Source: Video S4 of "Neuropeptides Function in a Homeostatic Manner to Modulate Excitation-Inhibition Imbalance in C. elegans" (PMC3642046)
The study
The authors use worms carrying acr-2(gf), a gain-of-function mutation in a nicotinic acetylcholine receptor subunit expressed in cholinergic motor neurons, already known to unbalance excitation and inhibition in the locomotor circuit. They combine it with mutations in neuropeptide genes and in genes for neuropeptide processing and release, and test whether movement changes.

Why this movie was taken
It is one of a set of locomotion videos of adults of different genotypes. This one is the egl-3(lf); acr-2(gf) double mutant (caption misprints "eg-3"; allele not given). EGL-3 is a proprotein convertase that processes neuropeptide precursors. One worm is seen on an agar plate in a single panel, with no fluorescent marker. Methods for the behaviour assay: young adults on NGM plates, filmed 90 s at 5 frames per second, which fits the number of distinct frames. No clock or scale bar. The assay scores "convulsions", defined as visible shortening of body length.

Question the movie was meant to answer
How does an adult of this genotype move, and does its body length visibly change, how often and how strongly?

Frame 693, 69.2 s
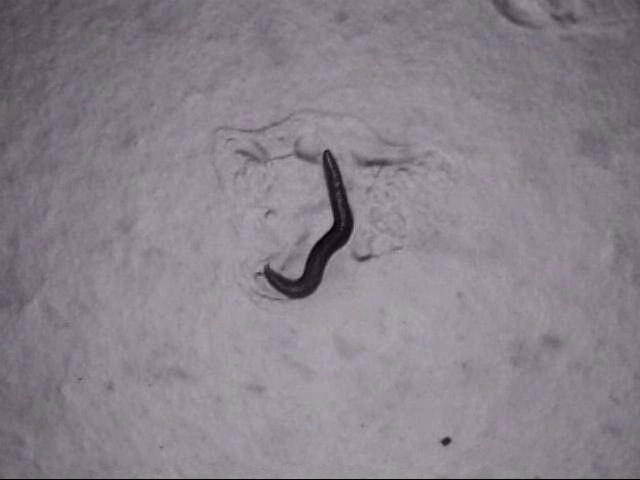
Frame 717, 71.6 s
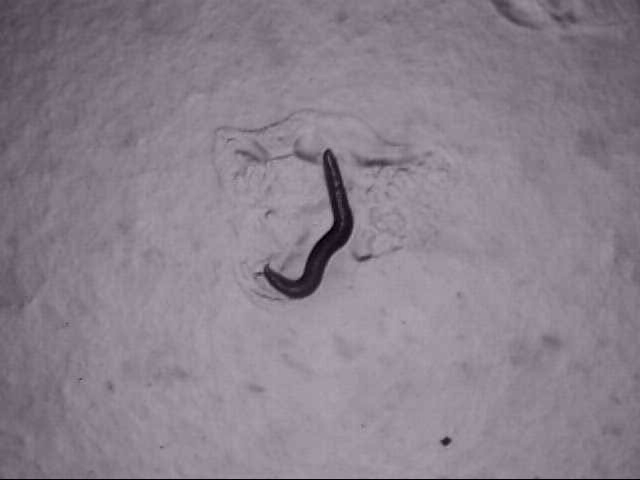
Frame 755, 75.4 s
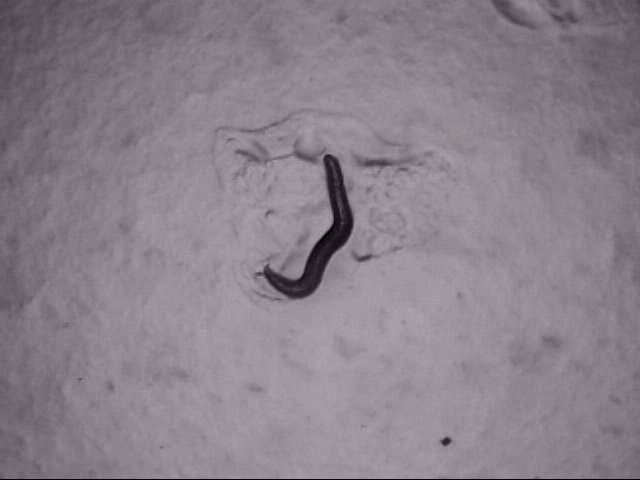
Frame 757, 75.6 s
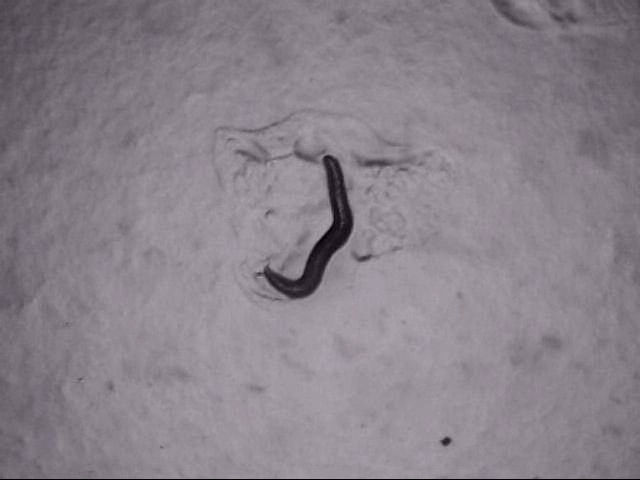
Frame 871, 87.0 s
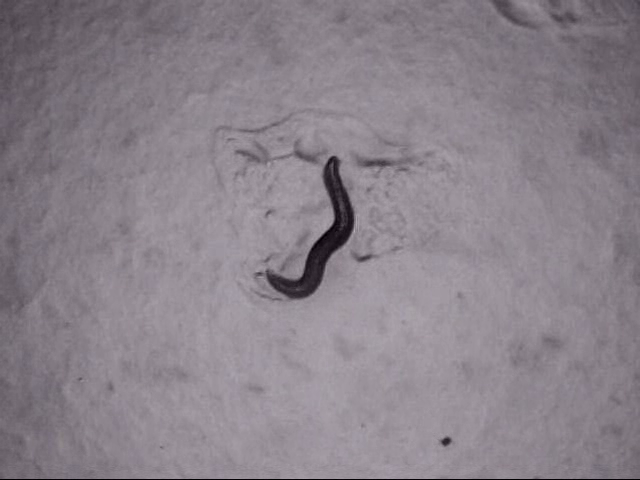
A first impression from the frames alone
A two-stage convulsion: slow shortening of the front, then an abrupt whole-body step. Seen: from about 73.5 s the head draws in by 2.5-3% over two seconds and becomes blunt while the tail holds. Then about 5-6% of body length is lost between roughly 75.7 and 76.6 s as the tail tip moves in. In most other bouts the ends move together within about 1.2 s. Inference: excitation may build locally in the anterior circuit and recruit the rest of the body once it passes a threshold; the other bouts may have a pre-phase too brief to see. It is also possible that a voluntary head withdrawal or head tilt simply preceded an ordinary convulsion.

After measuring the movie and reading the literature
A slow head pull-back before one convulsion
In one of nine convulsions in this one worm, the head end slowly drew back for about two seconds before the whole body suddenly shortened; in six of the other eight, the rear half began to shorten together with or slightly before the front half.

Two tests this claim needs could not be run: whether the head's early shortening is contraction or tilt, which needs depth or muscle calcium imaging, and whether it recurs in other animals, since body length could not be measured in the other movies. A third, whether the front leads in other bouts, came out mostly against it.

The worm barely travels and shortens nine times in 90 s by 7-11%. In one of the nine, length falls slowly by 3% between 73.4 and 75.2 s and then by about 6% more by 76.6 s. A second segmentation gives 2.5 and then 10 px per second. The recurrent colour jump lies between the stages and no frames repeat. The observation is real, with one correction: the rear is not fully still, having crept about 2 px by 75.2 s, while the front lost about 4.5 px by 74.6 s.

What the early stage is remains open. A head movement before an ordinary convulsion is slightly preferred (about 45%). Nose turns are frequent before bouts here: five of eight pre-onset windows exceed the quiet 90th percentile, three of them securely. Nose bends also precede three bouts in the sbt-1; acr-2(gf) movie. But several measurements go against a simple turn. The front had shortened by 74.6 s, when the nose pointed as it had at 73.0 s. The bout at 86 s had a larger nose swing and no early loss. The neck thickened by about 5%. These favour drawing-in, or tilt with some contraction.

The first reader's account, local anterior excitation that recruits the body, stays at about 40%. Measured at half of the loss, the rear half leads in seven of nine bouts and ties in two. Measured at the first 10%, the front leads in three, including this one and two with poor baselines, ties in three and trails in three. So an anterior lead is not general in this worm, and excitation itself was not observed. In the sbt-1 movie the order of motion varies between bouts. A defecation contraction is unlikely, because the posterior step should come first.

The source paper counts convulsions; in its searched text and Figure 1 it shows no order or stages. Fouad and colleagues already report a few anterior-only convulsions in unlesioned acr-2(gf) worms, independent anterior and posterior ones after cord cutting, and a proposed local threshold. What is left is a single timed event in one worm.

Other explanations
1. Partial anterior contraction that then recruits the body (first reader), about 40%. For: the 'against' items above; continuity with the fast stage; at the 10% point the front leads in 3 of 9 bouts (1 s by 0.4 s, with no earlier baseline; 42 s, where the baseline is spoiled by the dark track; 73-76 s by 0.8 s); anterior-only convulsions exist in acr-2(gf). Against: at the 10% point 3 of 9 tie and the rear leads in 3 of 9 by 0.2-0.4 s; at the 50% point the rear leads in 7 of 9 (by 0.2-0.8 s) and 2 of 9 tie, front leads in 0 of 9. These lags share a geometric reference, so body sliding can bias them, and 0.2 s is one frame. 2. Defecation anterior contraction, about 5%: it should follow a posterior contraction by about 3 s and none was seen before 73.4 s; egl-3 loss reduces it. 3. Segmentation or video artefact, about 10%: colour jump falls at 75.4/75.6 s, between the stages; no repeated frames; two segmentations agree, but both depend on a dark-threshold outline of a thin nose tip.

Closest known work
Nearest, opened: PMC7930185 (Fouad 2021). Same: acr-2(gf); mock-lesioned worms show mostly whole-body and a few anterior-only convulsions; after cutting the ventral cord, anterior and posterior convulse independently, anterior more often; authors suggest a local excitation threshold. Differs: no egl-3 loss; events scored by eye by region; no slow-then-fast time course in the passages read. Left as new: one timed event in one unlesioned egl-3; acr-2(gf) worm. PMC2787625 (opened by keyword): defines acr-2(gf) spontaneous shrinking; nothing on order in passages returned. PMC10349088 (opened by keyword): order of defecation contractions; egl-3 reduces the anterior step. PMC6200019 (not opened; search only): drug-induced head-bobbing convulsions in unc-49. Qi 2013, J Neurosci, cited in PMC7930185, did not turn up.

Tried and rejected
First crop cut off the head; its lengths were discarded. One tracking run returned nothing. Texture tracks of the neck lost their landmark after 74.4 s and were not used later. Matching the head outline to a truncated earlier outline gave a best shift of 2-3 px with fit errors up to 1 px, so neither pure truncation nor pure thickening fits. Areas in the other movies were spoiled by overlap. Regional motion energy in S2 showed tail before the main head motion near 26.5 and 56.5 s, but head motion rising before the tail near 12 s, so it gives no single order; S3 and S5 gave no clean isolated bouts. In the earlier version I put head movement at 60% and said the rear led or tied in all other bouts; that used only the 50% point, and the 10% point weakens it. Tests needed but not run: length by segment in other animals, tilt versus contraction (depth or muscle calcium), higher frame rate.

